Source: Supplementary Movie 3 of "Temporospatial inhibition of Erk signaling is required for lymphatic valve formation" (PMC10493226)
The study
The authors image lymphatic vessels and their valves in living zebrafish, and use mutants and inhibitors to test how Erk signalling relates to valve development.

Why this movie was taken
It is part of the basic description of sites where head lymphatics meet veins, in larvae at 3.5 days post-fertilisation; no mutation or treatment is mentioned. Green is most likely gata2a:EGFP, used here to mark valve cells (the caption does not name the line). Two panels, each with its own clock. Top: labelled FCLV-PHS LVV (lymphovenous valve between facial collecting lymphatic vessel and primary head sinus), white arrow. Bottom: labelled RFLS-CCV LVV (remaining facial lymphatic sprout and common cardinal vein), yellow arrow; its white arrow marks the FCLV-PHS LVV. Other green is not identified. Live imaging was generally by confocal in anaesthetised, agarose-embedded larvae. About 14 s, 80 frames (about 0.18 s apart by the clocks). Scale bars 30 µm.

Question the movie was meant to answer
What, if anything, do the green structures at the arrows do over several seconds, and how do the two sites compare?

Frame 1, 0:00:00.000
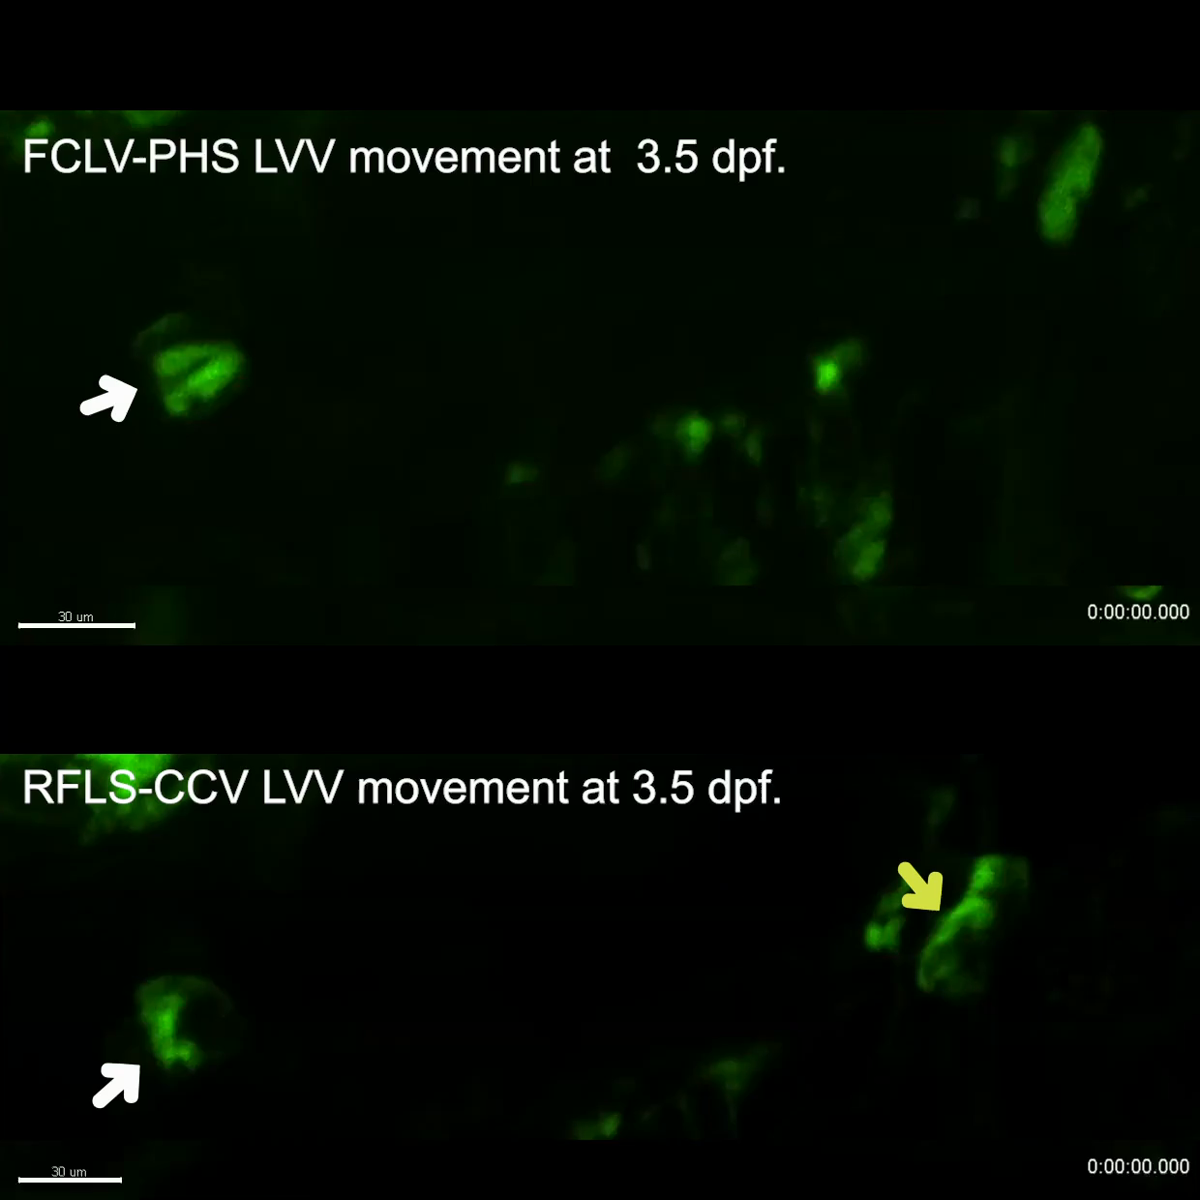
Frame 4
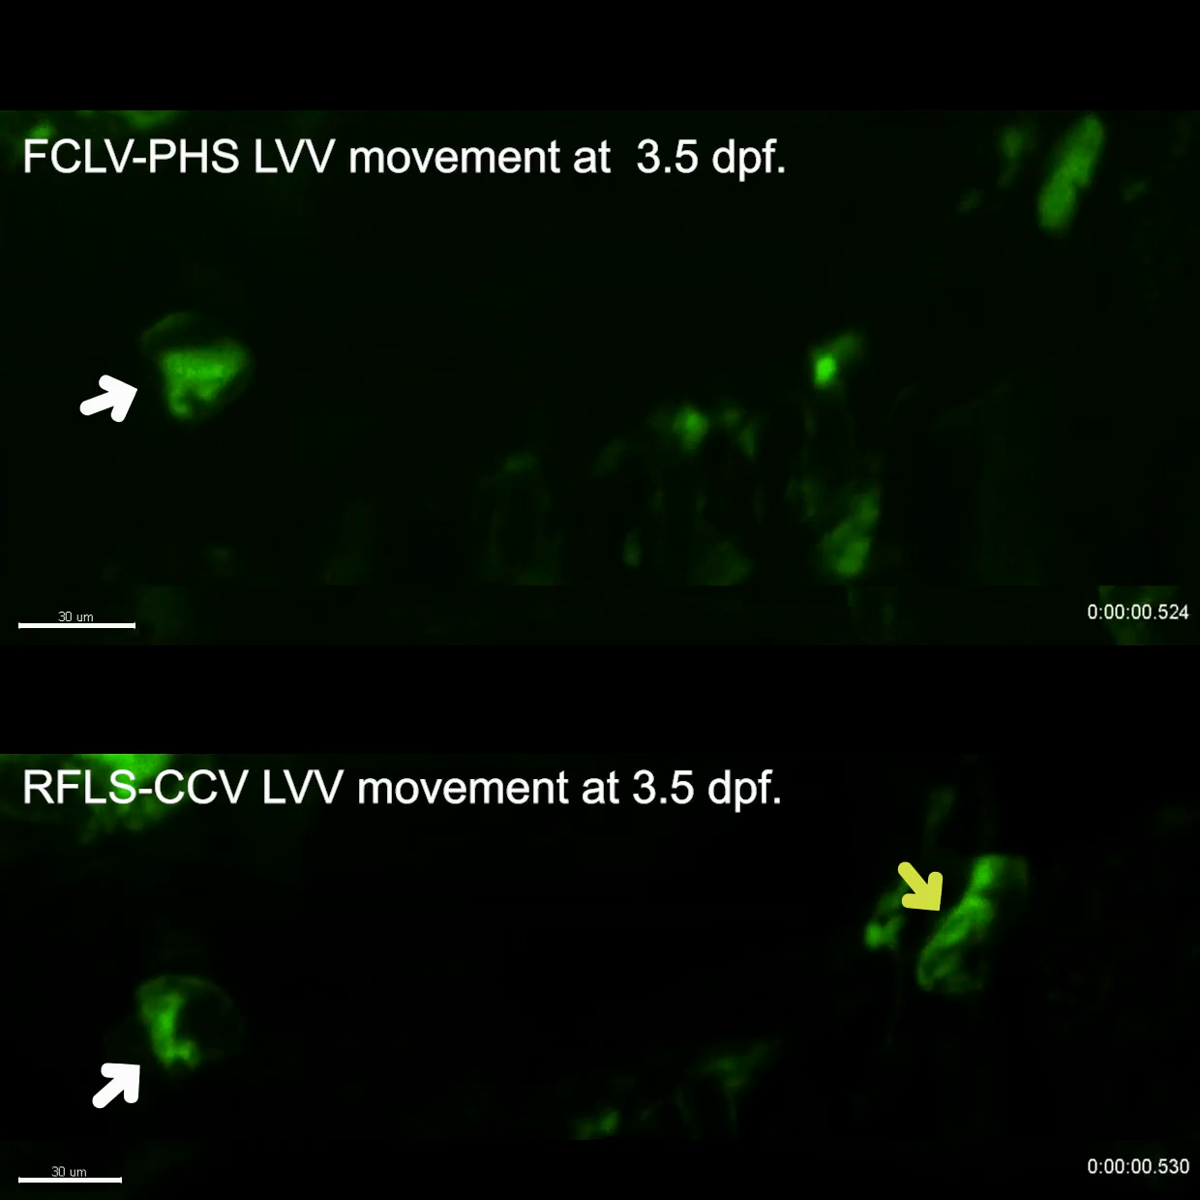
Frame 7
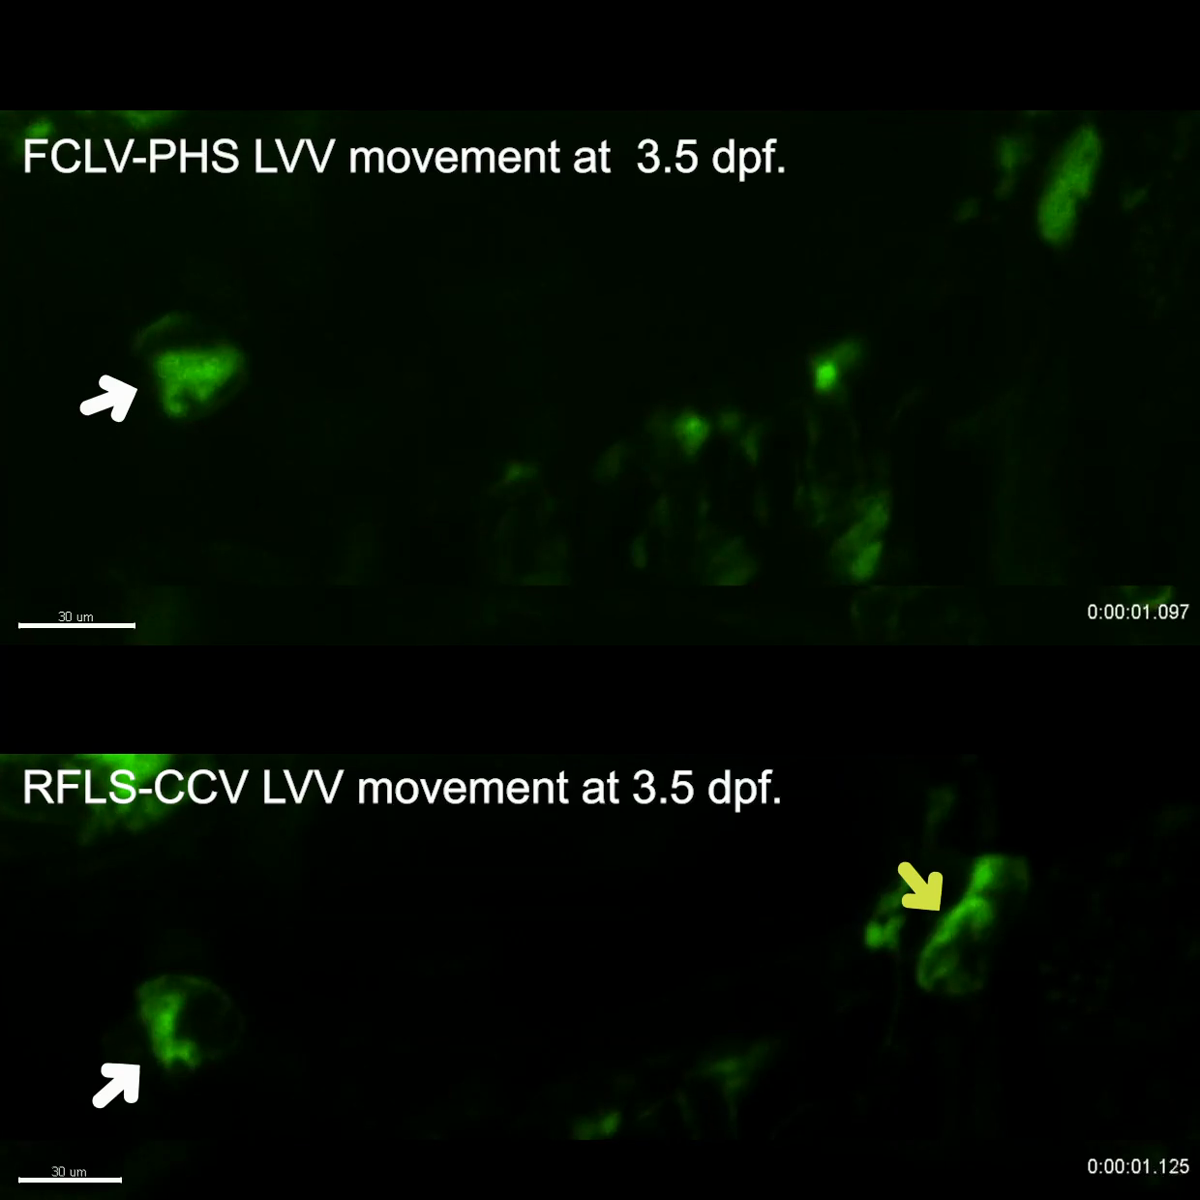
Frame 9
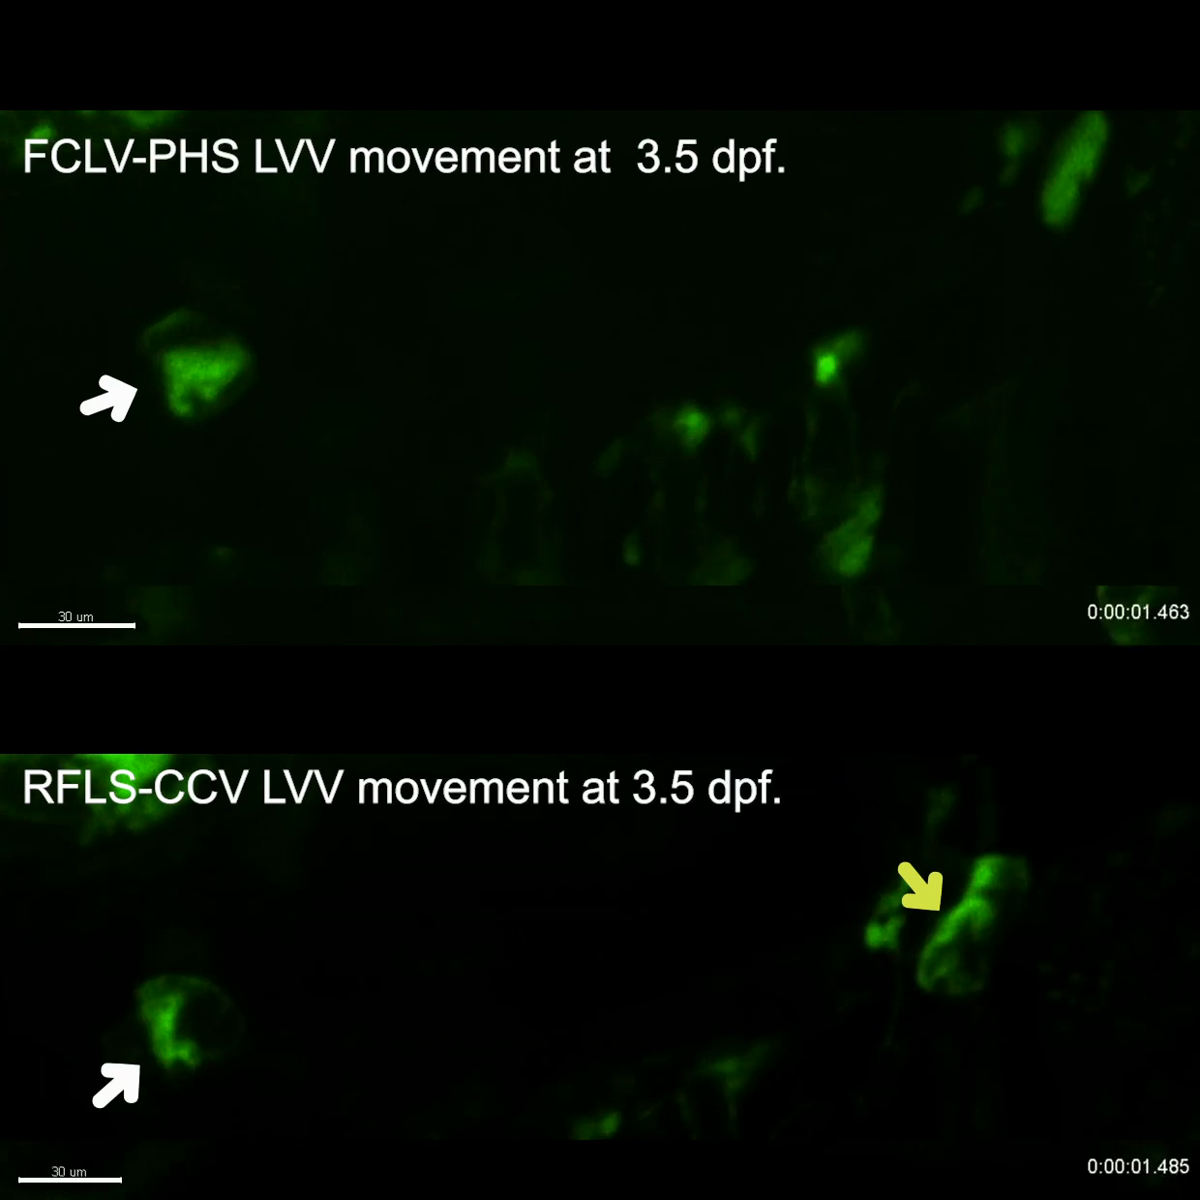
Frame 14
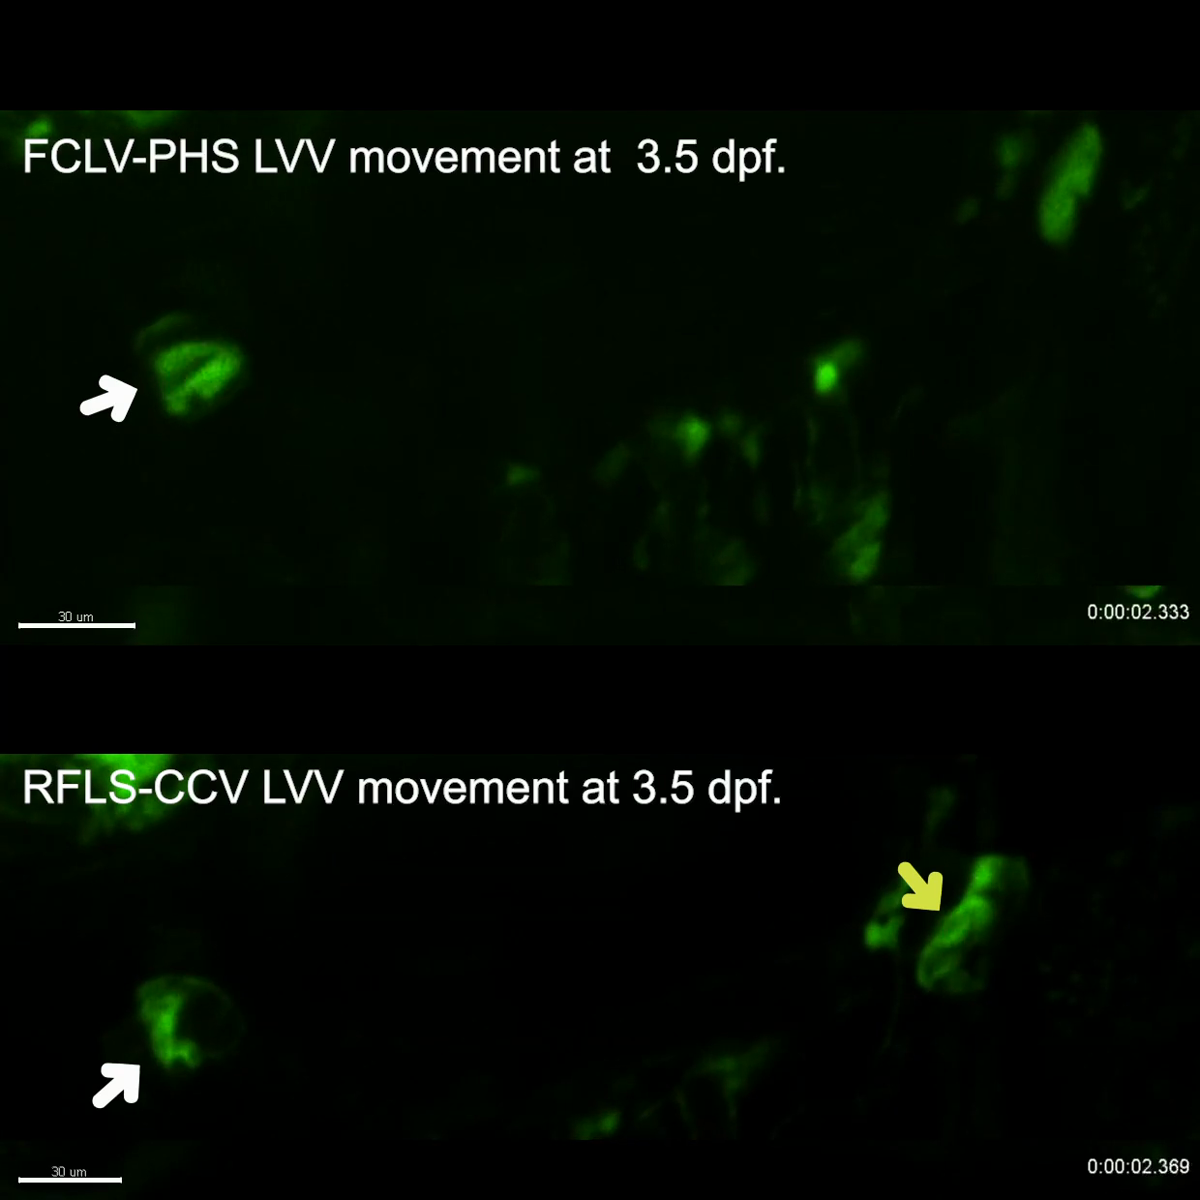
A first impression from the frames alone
One-sided flap strokes on every cycle of about 0.37 s, spending about a third of each cycle against its wall. One inner band of labelled cells swings about 2.5 µm out from the oblique edge and back while the outer wall and neighbouring patch keep their form. It keeps a bend at its upper end, as though hinged there. A cycle of 0.37 s fits nearly every sampled position, including the long outward runs. The background does not say that this outlet moves rhythmically, that only one band moves, or that the cycle is uneven. Cardiac drive is inferred, since the heart is not in view. The uneven cycle may reflect the venous pressure waveform. Whether the outward position is open or closed is unknown.

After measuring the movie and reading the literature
Lymph outlet flap beats at heartbeat-like rate
In one recording of a young zebrafish, a flap at a lymph outlet beside a large vein swings about 2-3 micrometres every 0.37 seconds, at the same rate as tissue below it, while another lymph valve in the same picture stays almost still.

The tests that would settle the cause (heart in view, heart stopped, tracer, volume imaging) cannot be run on these files. What follows is strong on motion and weaker on mechanism.

Lymph from the larval zebrafish head drains into veins through small outlets that should let lymph out and keep blood back. At the RFLS-CCV outlet, in the 1 labelled recording available, a green band along an oblique edge beats.

Frames were shown about every 0.18 s and the suspected cycle is 0.37 s, so a sampling illusion was the first risk. I read every clock: unequal gaps let real and false rates be told apart. With tissue shifts removed, the band fits 2.676 Hz (0.374 s) with 95% of variance explained, against 68% for the nearest alias. Folded, it stays near the wall for about 35% of the cycle, crosses quickly and holds an outward plateau. Swing is 2.2 µm by centroid, 2.8 µm at the inner edge; the upper end is fixed. About 38 cycles have about two samples each, so 'every cycle' is a fit.

Is it the heart? About 160 per minute suits a larva. Two patches below the valve move 0.6-0.7 µm at that rate, half a cycle from the flap, and the lower pouch 0.43 µm. So a likely pulse reference was in view, and the surroundings are not wholly still. In Movie 13, 1 unlabelled structure at the matching place has one band at 2.17 Hz and no significant rhythm in the other; but a nearby patch moves more than the band, so tissue may carry it. Another unlabelled oblong in the upper panel shows no clear rate.

The useful contrast is within one recording: the FCLV-PHS valve there moves 0.05 µm or less at the flap's rate. In the upper recording that valve changes irregularly, partly with tissue jerks, though weak components near 2.7 and 5.6 Hz are present, and its leaflets may be out of plane in the lower one. The paper calls motion at the two sites 'similar', and the passages I read give no rhythm. A review by the describers of these valves speculates that jaw and gill muscles drive this lymph.

Open: a slanted sheet moving in depth could mimic the slide; a second leaflet may be out of plane; the open position is unknown. Supplementary Fig. 1b was not viewed. A flap beside a great vein following the pulse is physically expected, so this is a new, well-measured case of a familiar kind in one fish.

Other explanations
1. Aliasing or frame alternation: rejected, about 0.02. Unequal gaps separate 2.68 from 5.59 Hz (95% vs 68%); intermediate positions occur. Caveat: 25-frame segments alone do not separate them well.
2. Whole-tissue motion: rejected as main cause, about 0.03; jerks are irregular and were removed, upper cells move 0.05 µm or less.
3. Slanted sheet shifting through focus: not excluded, about 0.2 as main cause. For: integrated signal about 16% higher outward, and a tilted sheet also appears to slide. Against: fixed upper end, peak brightness nearly kept (141 vs 131). Needs volume imaging.
4. Bending of the whole pouch with the vein wall rather than a free leaflet: about 0.3. Lower pouch moves 0.43 µm in antiphase, about a fifth of the flap's centroid swing.
5. Intrinsic lymphatic contraction: under 0.05; rate shared with surrounding tissue.
6. An opposite leaflet out of plane: possible, so 'one-sided' holds only for this plane.

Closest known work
Nearest opened: PMC10493226 (source): same valve, same movie, qualitative leaflet motion said to be similar at the two sites. Left as new: the period, uneven cycle, fixed end, shared rate with tissue, and the same-recording contrast.
PMC9299638 (Shin and Lawson review, read in part): zebrafish facial and FCLV-PHS valves; anaesthesia affects flow and jaw or gill muscles are speculated to drive lymph. Different valve and drive; no heartbeat-rate leaflet motion in the passages read.
PMC12828174 (thoracic duct review, passages opened): cardiac-timed 1-2 mmHg pressure waves in some studies, none in others; respiration-timed action proposed for the outlet valve. Mammals, no leaflet tracking.
PMC12022353 (thoracic duct ultrasound, passages opened): human terminal duct valve movement, no cardiac timing in the passages read.
PMC11781961 (not opened, abstract opening only): model venous valve moves periodically over the cardiac cycle.
Shin et al. 2019, the original zebrafish valve paper, was not found by search and not read; its movies could hold a precedent.

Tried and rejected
Results against the reading. FCLV-PHS valve is not wholly free of the rhythm: upper-panel second component has weak peaks at 5.58 and 2.68 Hz (R2 0.23, 0.21); lower-panel second component peaks at 2.72 Hz (0.52, but fits include a slow trend and nearly as good peaks lie at other rates); its tiny displacement has R2 0.70 in quiet frames, again mostly trend since rival rates fit as well; in Movie 13 its sideways motion peaks at 2.15 Hz, 0.19 µm, just under the shuffle limit (0.24 vs 0.27). Main-movie neighbour fits had no shuffle test.
First Movie 13 tracking stuck at zero and was replaced by a gradient tracker that recovers a known shift. Some sideways values in a check had the same fault; its upper-panel tracks were not redone. Mutant panel of Movie 13 seen only by principal components, no rhythm claimed. Red-cell signal gave no clear rate.

